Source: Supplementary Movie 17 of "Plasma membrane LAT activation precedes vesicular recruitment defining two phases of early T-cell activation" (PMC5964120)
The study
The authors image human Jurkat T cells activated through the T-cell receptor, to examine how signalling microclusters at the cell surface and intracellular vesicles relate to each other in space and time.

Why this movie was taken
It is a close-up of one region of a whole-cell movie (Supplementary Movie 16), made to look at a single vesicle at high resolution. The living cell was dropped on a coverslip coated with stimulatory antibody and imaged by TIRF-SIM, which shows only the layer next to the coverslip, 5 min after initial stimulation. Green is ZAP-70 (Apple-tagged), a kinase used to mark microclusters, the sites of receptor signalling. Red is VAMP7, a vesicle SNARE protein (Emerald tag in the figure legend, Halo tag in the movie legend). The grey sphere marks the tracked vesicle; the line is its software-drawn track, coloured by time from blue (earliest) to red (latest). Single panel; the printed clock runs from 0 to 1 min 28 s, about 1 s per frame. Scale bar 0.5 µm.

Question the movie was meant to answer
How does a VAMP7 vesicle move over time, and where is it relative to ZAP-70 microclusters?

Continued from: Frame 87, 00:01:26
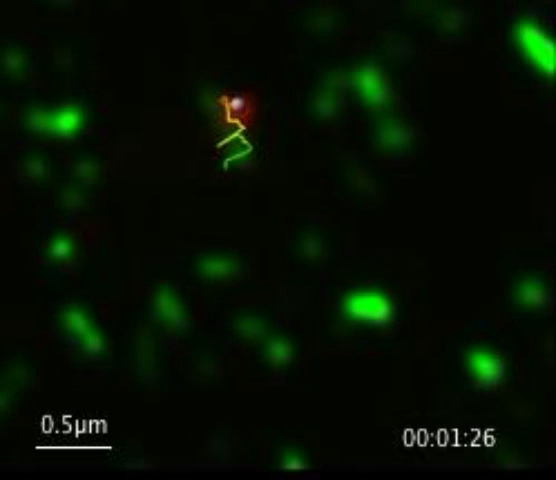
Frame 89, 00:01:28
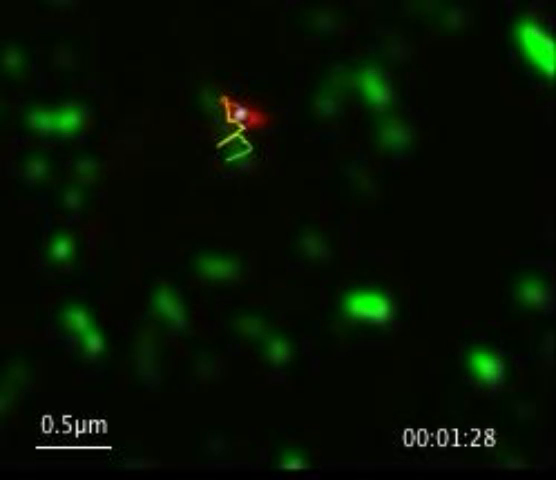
The vesicle probably edges away from the faint ZAP-70 at the far end of the elongated microcluster and stretches as it does so. By 1:28 its VAMP7 is drawn out to about 0.3 µm, brightest at the end away from that ZAP-70. The peak is brighter but the total is little changed, so this looks more like a change of shape than further descent toward the membrane. The track follows by only about 0.07 µm, so it understates the shift. Movement during acquisition, a tubule pulled from the vesicle, or a second vesicle alongside could each explain the stretched shape. Persistence of a bright VAMP7 spot further weakens complete fusion at 1:21, if this is the same vesicle; its total, still under half that before the loss, leaves partial loss of VAMP7 or incomplete descent open.

ZAP-70 there does not brighten. Over the movie, VAMP7 reaches an already established microcluster and then lingers, slides and bobs around it for over a minute, which fits loose, repeated capture better than firm docking. Whether it delivers LAT remains open, since LAT is not labelled and no fusion is clearly seen.

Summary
The T cell is already signalling when the movie starts: engaged receptors hold ZAP-70 in separate microclusters, which stay almost fixed for 88 s. A VAMP7 vesicle moves against this array. It starts in a gap about 0.5 µm from an elongated microcluster, jitters until 5 s, then approaches with reversals and overlaps the cluster's near end by 17 s. It shifts around that tip for about 15 s and backs off slightly by 35-37 s. VAMP7 fades at 37-48 s and stays weak until about 1:04, so the vesicle's identity is insecure there. A compact spot returns at 1:05-1:08, reaches the far end by 1:12, stalls, vanishes at 1:21, reappears at 1:26 at under half its former brightness and edges away from the faint ZAP-70 by 1:28. Loose, repeated capture with vertical movement explains this best; the cortical actin, motors or tethers behind it are my guesses. No fusion is clearly seen. ZAP-70 at the contact shows no lasting rise, although the cluster's far end gains kinase before the vesicle overlaps the cluster.

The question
The movie answers partly. The vesicle moves in short, irregular steps with reversals, from a gap between microclusters (0:00) to the near end of one established microcluster (0:17-0:19), and VAMP7 later appears at its far end (1:12-1:19) and just beside it (1:28). The microcluster was there first, so this vesicle did not seed it. Continuity is uncertain at 0:40-1:04 and 1:21-1:25, when VAMP7 is weak or absent; from 0:40 to 0:46 the marker sits about 0.25 µm from the strongest remaining VAMP7, and two separate patches are visible at 0:58. New images come only about every 2.3 s, so pauses and flashes shorter than that are invisible. Distances follow this movie's scale bar; the whole-cell movie's bar would make them about 0.6 times as long. One vesicle among closely spaced clusters cannot exclude chance encounter, and lateral overlap does not prove docking. LAT delivery is untested because LAT is unlabelled, and ZAP-70 is no stand-in for it: other TIRF-SIM work places ZAP-70-bound receptor and LAT complexes in distinct domains of a microcluster [PMC6336795].

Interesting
First, VAMP7 repeatedly dims or disappears and returns near the same microcluster (0:24-0:28, 0:37-1:08, 1:21-1:26). The vesicle may bob vertically while locally retained; I am moderately sure, since another vesicle could replace it. Multi-angle TIRF would measure height, and a pH-sensitive luminal VAMP7 tag would reveal fusion.

Second, the visited microcluster is not static. ZAP-70 at its far end averages about 1.8 times its starting level from 0:10 to 0:28, beginning before the vesicle overlaps the cluster, and its middle brightens about 1.5-fold at 0:54-0:56 as weak VAMP7 returns there. Both changes exceed those in other clusters over the same intervals, and both subside. Kinase binding and closer membrane contact are both possible; confidence that the vesicle causes either is low, and the first rise occurs half a micrometre away from it. Comparing ZAP-70 traces for many visited and unvisited clusters, with a membrane marker for height, would test this.

Third, VAMP7 advances along the cluster's long axis at 1:06-1:12, and is drawn out at 1:28. A cytoskeletal track beside the cluster, and possibly a membrane tubule, could explain these; confidence is low, given motion blur and possible second vesicles. Faster imaging with labelled microtubules and actin, plus acute depolymerisation of each, would discriminate.

